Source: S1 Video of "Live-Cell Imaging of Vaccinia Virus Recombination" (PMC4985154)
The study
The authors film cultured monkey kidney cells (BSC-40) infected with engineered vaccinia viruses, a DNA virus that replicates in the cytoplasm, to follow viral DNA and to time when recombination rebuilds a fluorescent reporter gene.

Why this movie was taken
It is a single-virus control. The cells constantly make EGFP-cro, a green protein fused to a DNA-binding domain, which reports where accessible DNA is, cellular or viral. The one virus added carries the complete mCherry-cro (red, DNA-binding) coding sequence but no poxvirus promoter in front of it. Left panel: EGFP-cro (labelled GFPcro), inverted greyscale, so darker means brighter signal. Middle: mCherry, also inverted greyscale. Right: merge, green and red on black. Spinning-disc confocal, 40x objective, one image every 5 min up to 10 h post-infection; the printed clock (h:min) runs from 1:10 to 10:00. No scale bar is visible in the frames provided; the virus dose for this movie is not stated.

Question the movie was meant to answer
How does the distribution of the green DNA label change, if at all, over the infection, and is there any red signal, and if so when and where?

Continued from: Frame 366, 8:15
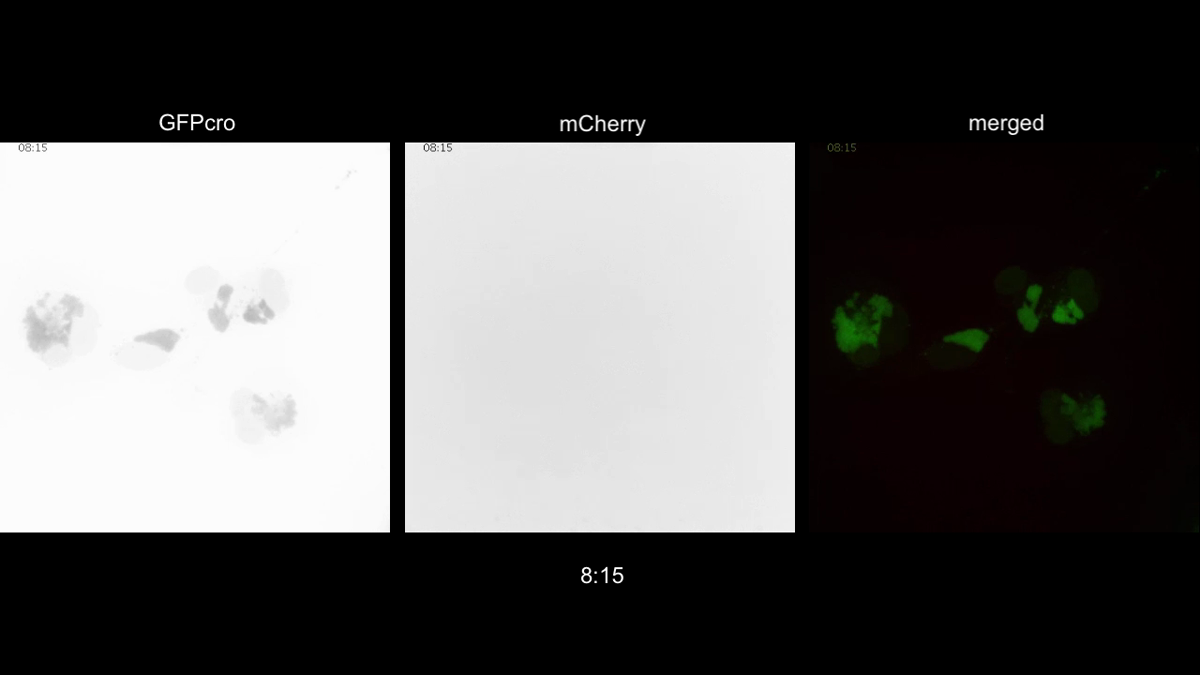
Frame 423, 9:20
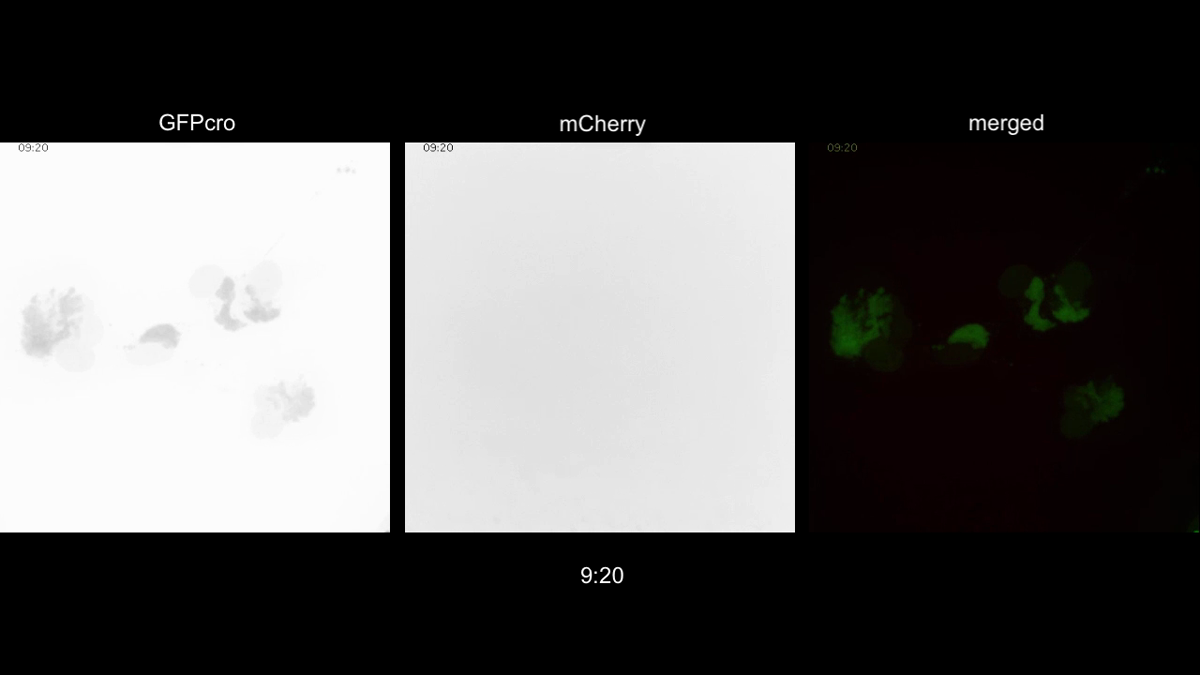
Late viral factories are opening out rather than rounding up, as expected if viral DNA is being packaged and membranes divide the compartment, though this label cannot show virions. In the large-mass cell, the granular body frays into strands separated by pale channels by 9:10–9:20. In the lowest cell, strands arch around a pale space at 8:45, then fade further.

The fourth cell's pale gaps close by 8:25, favouring incomplete merging over the DNA-poor spaces I suggested. Its joined factory then sends an arm along the nucleus, which turns ragged by 9:20. The uppermost factory narrows at its waist and spreads a foot toward it, probably under cytoskeletal pull. The elongated cell differs: its factory shortens into a smooth cap on the nucleus, while specks collect at the opposite pole, possibly factory fragments or particles.

EGFP-cro dims overall, so packaging, bleaching and falling sensor supply remain hard to separate. mCherry is still undetectable, even after the fourth cell's sites joined.

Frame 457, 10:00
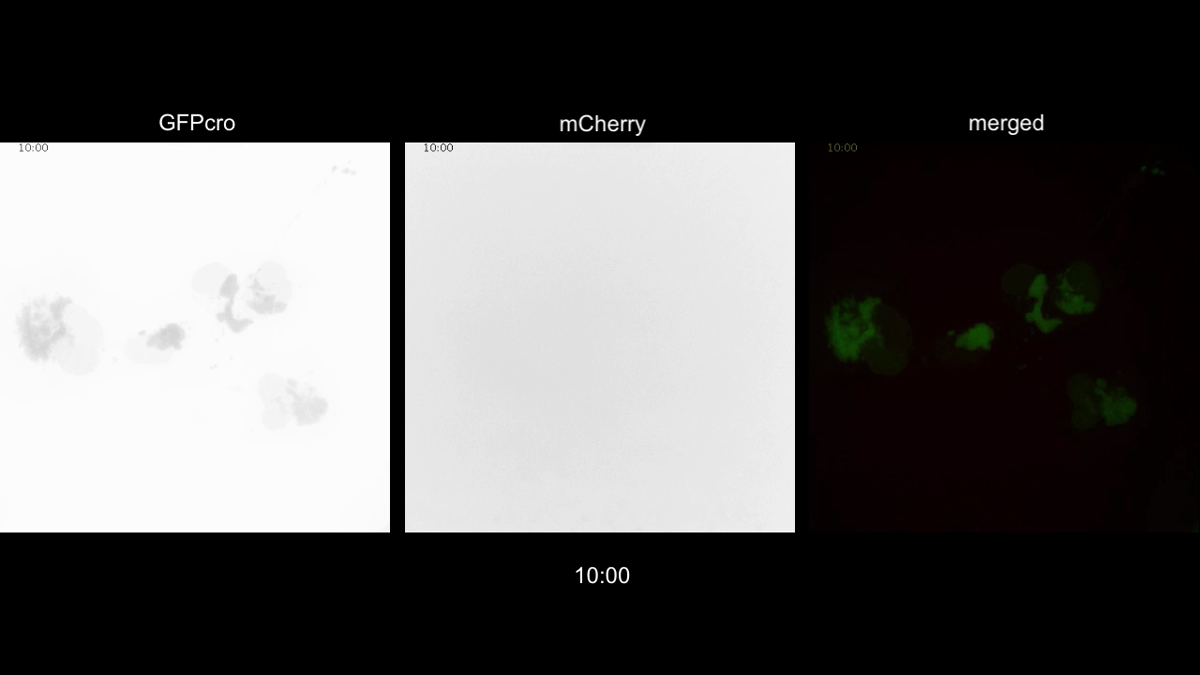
Late viral factories are still being remodelled rather than settling into a final form. In the elongated cell, the smooth cap is drawn to a point by 9:45, then contracts into a compact, knobbly clump by 10:00. The lowest cell's strands arch around a pale space at 9:40, then gather into a lobed body. The large-mass cell's frayed DNA draws together, keeping pale gaps and exposing more of the clustered nuclei beside it. These reversals weaken my 9:20 view of one-way opening; cytoskeletal forces and internal membranes probably keep deforming the compartments. In the fourth cell, the factory breaks into uneven lobes over the nucleus.

Over the whole movie, EGFP-cro in the cluster goes from nuclei plus a diffuse cytoplasmic pool to factories holding about half of the visible signal, with nuclei keeping about a quarter. Factory area more than doubles from 4:00 to 10:00 while factory signal halves, so sensor is both spread out and lost. Cell-associated mCherry never becomes detectable by 10:00, so replication and factory fusion alone did not measurably express the promoterless gene. This supports reading mCherry in the recombination experiments as a sign that a promoter has been joined, within this assay's detection limit.

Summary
EGFP-cro binds accessible DNA, so its distribution reports the balance between host chromatin and vaccinia genomes. At 1:10 it is concentrated in nuclei, over a diffuse cytoplasmic pool about a quarter as bright. Cytoplasmic puncta become obvious in one cell by 1:45, then enlarge and brighten, as expected if uncoated genomes found replication factories. By 2:20 at least five of the six original cells have such sites; the last has a persistent speck from about 2:55 that clearly grows from 3:10–3:20. From 2:20 to 3:10 nuclei near many factories pale while the fourth nucleus, still with almost no viral DNA, hardly changes, supporting the idea that viral DNA draws sensor from chromatin.

From about 2:35 factories meet repeatedly. Some probably fuse, but many contacts reverse. Paling starts in the oldest infection at about 3:05; from about 4:10 signal falls in all cells together, partly an imaging effect. Factories grow patchy and angular, the late cell's from about 6:10. By 10:00 fewer, irregular bodies lie against faintly labelled nuclei and are still being reshaped. DNA packaging, internal membranes and cytoskeletal forces could explain this late phase. Cells also retract margins, migrate and extend processes, perhaps partly driven by infection.

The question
EGFP-cro moves from nuclei (1:10) to many cytoplasmic puncta (2:50), then to larger, fewer factories (4:00, 5:50) and dim, irregular perinuclear masses (10:00), which hold about half of the cluster's signal while nuclei keep about a quarter. No mCherry reporter signal builds up in any cell. A few very faint specks over cells at 1:10–1:15 fade by 1:20, before replication, and scattered pinpoints (including 2:05, 3:40, 7:10 and 8:55) each last one time point and lie off nuclei and factories. In the study's companion movie of a virus with a promoter-driven mCherry-cro, the same display shows mCherry on factories by 3:45 and strong signal in factories and nuclei by 8:05, so the empty channel here is informative if display settings match. Replication and factory contact alone did not measurably express the promoterless gene, supporting its use as a recombination reporter. These few cells cannot exclude weak or rare expression.

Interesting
1. The fourth cell reaches a given spot brightness about 1.5 h after the first cell, with only two sites, which become bright enough to fill the display range. Fewer entering genomes could delay detection and leave more sensor per site. Moderately sure of the pattern, unsure of the cause, since it is one cell. Test by varying dose and relating labelled core number to onset.

2. Factories touch and separate repeatedly, including the fourth cell's pair at 5:50–6:00, while in the uppermost cell a small site fuses and rounds up at 4:30–4:50. Boundaries, perhaps ER remnants or the viroplasm itself, may limit genome mixing and so recombination, as other work proposes [PMC6964908]. Fairly sure contacts reverse, though overlap in depth can mimic them. Test with fast three-dimensional imaging, an ER marker and differently tagged viral genomes.

3. Dimming has two parts. Before 4:00 it follows infection age: the isolated cell's factories pale from about 3:05 while the fourth nucleus changes little. Afterwards much of it is shared, with drops at 4:15–4:30 and 5:40–5:45 in every older cell and in the fourth nucleus, as bleaching, exposure or focus would give. Packaging may hide DNA, or infection may stop sensor synthesis. Fairly sure both parts exist, unsure of mechanisms. Test by imaging uninfected cells under the same exposure, blocking assembly with rifampicin, and measuring total EGFP-cro and viral DNA.

